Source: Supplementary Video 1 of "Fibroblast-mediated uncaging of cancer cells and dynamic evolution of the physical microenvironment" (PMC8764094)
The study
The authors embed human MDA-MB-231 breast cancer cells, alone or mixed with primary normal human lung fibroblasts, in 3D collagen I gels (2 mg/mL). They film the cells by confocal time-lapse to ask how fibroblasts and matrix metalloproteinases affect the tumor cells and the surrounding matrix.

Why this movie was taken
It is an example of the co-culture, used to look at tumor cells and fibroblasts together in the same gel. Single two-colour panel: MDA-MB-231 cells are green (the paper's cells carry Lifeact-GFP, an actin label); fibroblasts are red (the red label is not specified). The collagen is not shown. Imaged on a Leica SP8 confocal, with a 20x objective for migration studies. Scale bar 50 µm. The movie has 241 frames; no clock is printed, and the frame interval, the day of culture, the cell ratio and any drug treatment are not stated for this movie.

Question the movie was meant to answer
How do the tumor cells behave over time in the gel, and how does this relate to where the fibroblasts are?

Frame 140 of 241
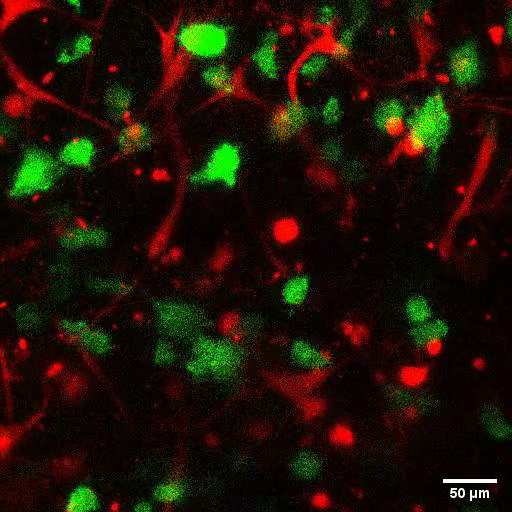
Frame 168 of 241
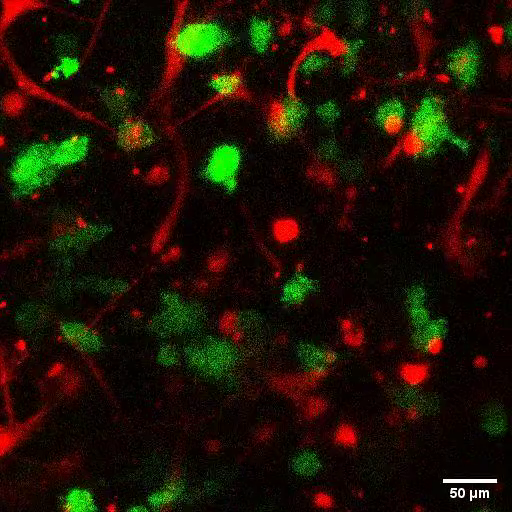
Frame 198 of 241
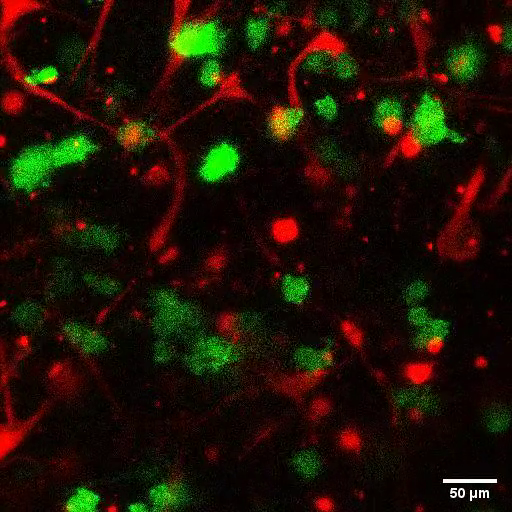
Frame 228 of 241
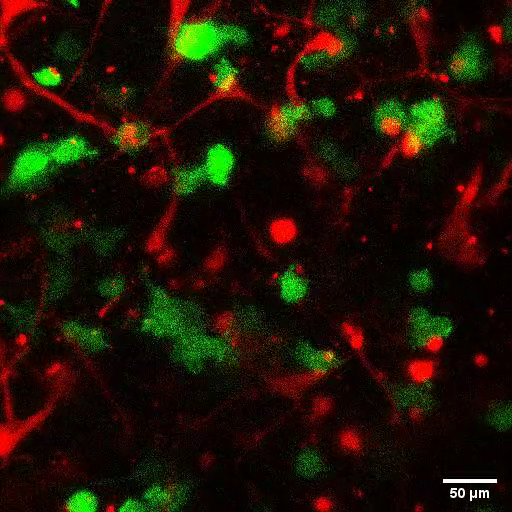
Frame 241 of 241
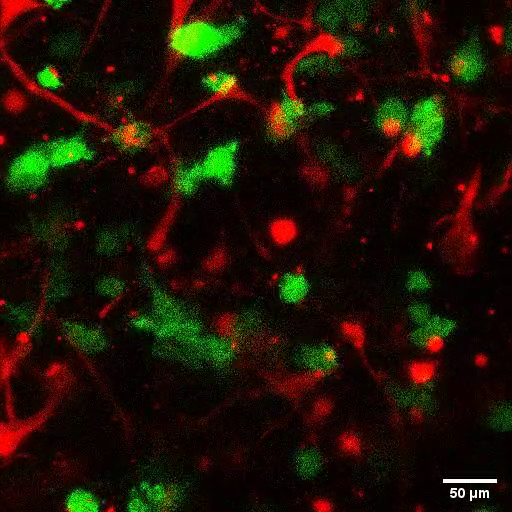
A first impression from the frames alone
The migrating cell grabs a previously still fibroblast-label fragment and carries it around its edge. The rod-like fragment keeps its place from frame 1 to about frame 158. The cell then touches it (165-168), surrounds it with finger-like lobes (172-179) and overlaps it (186-193). Afterwards the fragment moves from the lower to the upper edge of the cell (199-241). The coupling is seen; whether it is uptake, adhesion or trogocytosis is inference. The cell makes no further sustained advance after the capture and rounds up, so cargo handling may compete with locomotion. One event cannot establish that link.

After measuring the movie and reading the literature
Tumour cell seizes and shifts fibroblast debris
In one clear event, a crawling breast cancer cell in a collagen gel closes over a small red scrap of probable fibroblast debris with finger-like lobes, after which the scrap turns and shifts along the cell's edge; whether it is swallowed, and whether this makes the cell stop, is untested.

One limit comes first: the movie cannot test uptake, because it has no depth series or membrane or acid marker, and it offers no sound control for the claim that cargo stops the cell.

What is seen is one clear event. A small tumour cell crawls to a rod-like red fragment about 10 µm long and touches it around frames 160-168. Between frames 100 and 160 the fragment moved 1.9 px without turning, although it had shifted about 14 px in the first 21 frames. At frames 168-182 finger-like lobes surround it, and by 184 it lies wholly within the green outline. It then turns about 100 degrees, moves 7 px (6.6 µm), and passes from the lower to the upper-right edge.

Is the movement special? In that window, yes: 18 untouched spots moved at most 5.2 px, and two of three tracked spots under green moved more. Across the whole movie, no: 6 of 11 contacted and 17 of 39 untouched spots moved at least 6 px in some window, because gel and fibroblasts also move debris. Turning is a better sign, but one of four untouched elongated spots also gave a large, unchecked turn. The case therefore rests on timing: movement begins when the cell covers the fragment. A second particle, at the rim of another green cell, behaves likewise; a third candidate failed.

Physical coupling is the best inference, at about 0.8. Late in the movie the fragment sits at the margin, only about half inside, so surface handling and partial engulfment are equally likely. Biting a live fibroblast is unlikely, because the fragment was already free. Fibroblast origin rests on colour alone.

The cell's net advance falls from 20-30 to 2-8 px per 24 frames and it rounds up. But advance was already low at first contact, rose again as the cell covered the fragment, and ended beside a thick fibroblast process. With one event, cause is untested.

The paper does not report this in the text or the figures viewed; it uses such debris as gel markers. Its other movies cannot test it. The nearest work shows this same line engulfing dead cells and stromal cells. What is left as new is the filmed 3D setting. By inference, debris used as a gel marker may sometimes be moved by tumour cells.

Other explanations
1) Different depth, chance overlap: ~0.08. Against: turning starts with overlap. Depth itself cannot be tested.
2) Local gel deformation by this cell or the nearby fibroblast process moves a fragment still stuck to collagen: ~0.15 as sole cause. For: the gel and fibroblasts move untouched spots as far in other windows (up to 15.8 px). Against: in this window 18 of 18 untouched spots moved no more than 5.2 px, and the fragment turned ~100 deg.
3) Trogocytosis of a live fibroblast: ~0.02. The fragment was separate beforehand.
4) Green bleed-through into red: rejected. Fragment red peak ~200-235 before and after; red in the green core ~25-55.
5) Cargo handling stops the cell: ~0.1, n = 1, no valid control. Net advance was already low in frames 158-170 (7.0 px), though it rose to 12.8 in 170-182 as the cell moved over the fragment. The cell ends against a fibroblast process. One automated track of a cell with no noted capture stayed at 1-6 px per 24 frames; these tracks are unchecked and one probably hopped.

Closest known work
Nearest: PMC9818278 (opened in part): MDA-MB-231 engulf killed, red-stained MDA-MB-231; same line, dead cargo, but 2D, whole cells, same-type cargo, no carriage.
PMC10561721 (opened in part): MDA-MB-231 engulf mesenchymal stromal cells; stromal cargo, but whole cells.
PMC7048872 (opened in part): MDA-MB-231 is macropinocytic, and necrotic debris prevents its doxorubicin-induced death; not visible handling in 3D.
PMC9632905 (opened in part): Lifeact-GFP MCF-7 build actin around prey; senescent cells after doxorubicin.
PMC7262594 (opened in part): fly macrophages draw in debris with lamellipods or filopods.
PMC6342997 (abstract opening only, not opened): migration on fibroblast protrusions; its opening mentions no debris.
LEFT AS NEW: only the setting, i.e. time-lapse of a fibroblast-coloured fragment being handled in a 3D collagen co-culture (1 clear, 1 likely event).

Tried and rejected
Bleed-through rejected; repeated frames not seen. Chance overlap and gel drift made less likely in this window, not excluded. A general 'contacted debris moves more' claim failed: 6/11 against 17/39. A third candidate near x~222, y~80 failed: its red spot stays beside a fibroblast while the cell moves over and off it. A rigid 'cell rotates with cargo' reading fails: the bearing goes anticlockwise, the axis clockwise. The comparison of stopping in other cells was too crude.

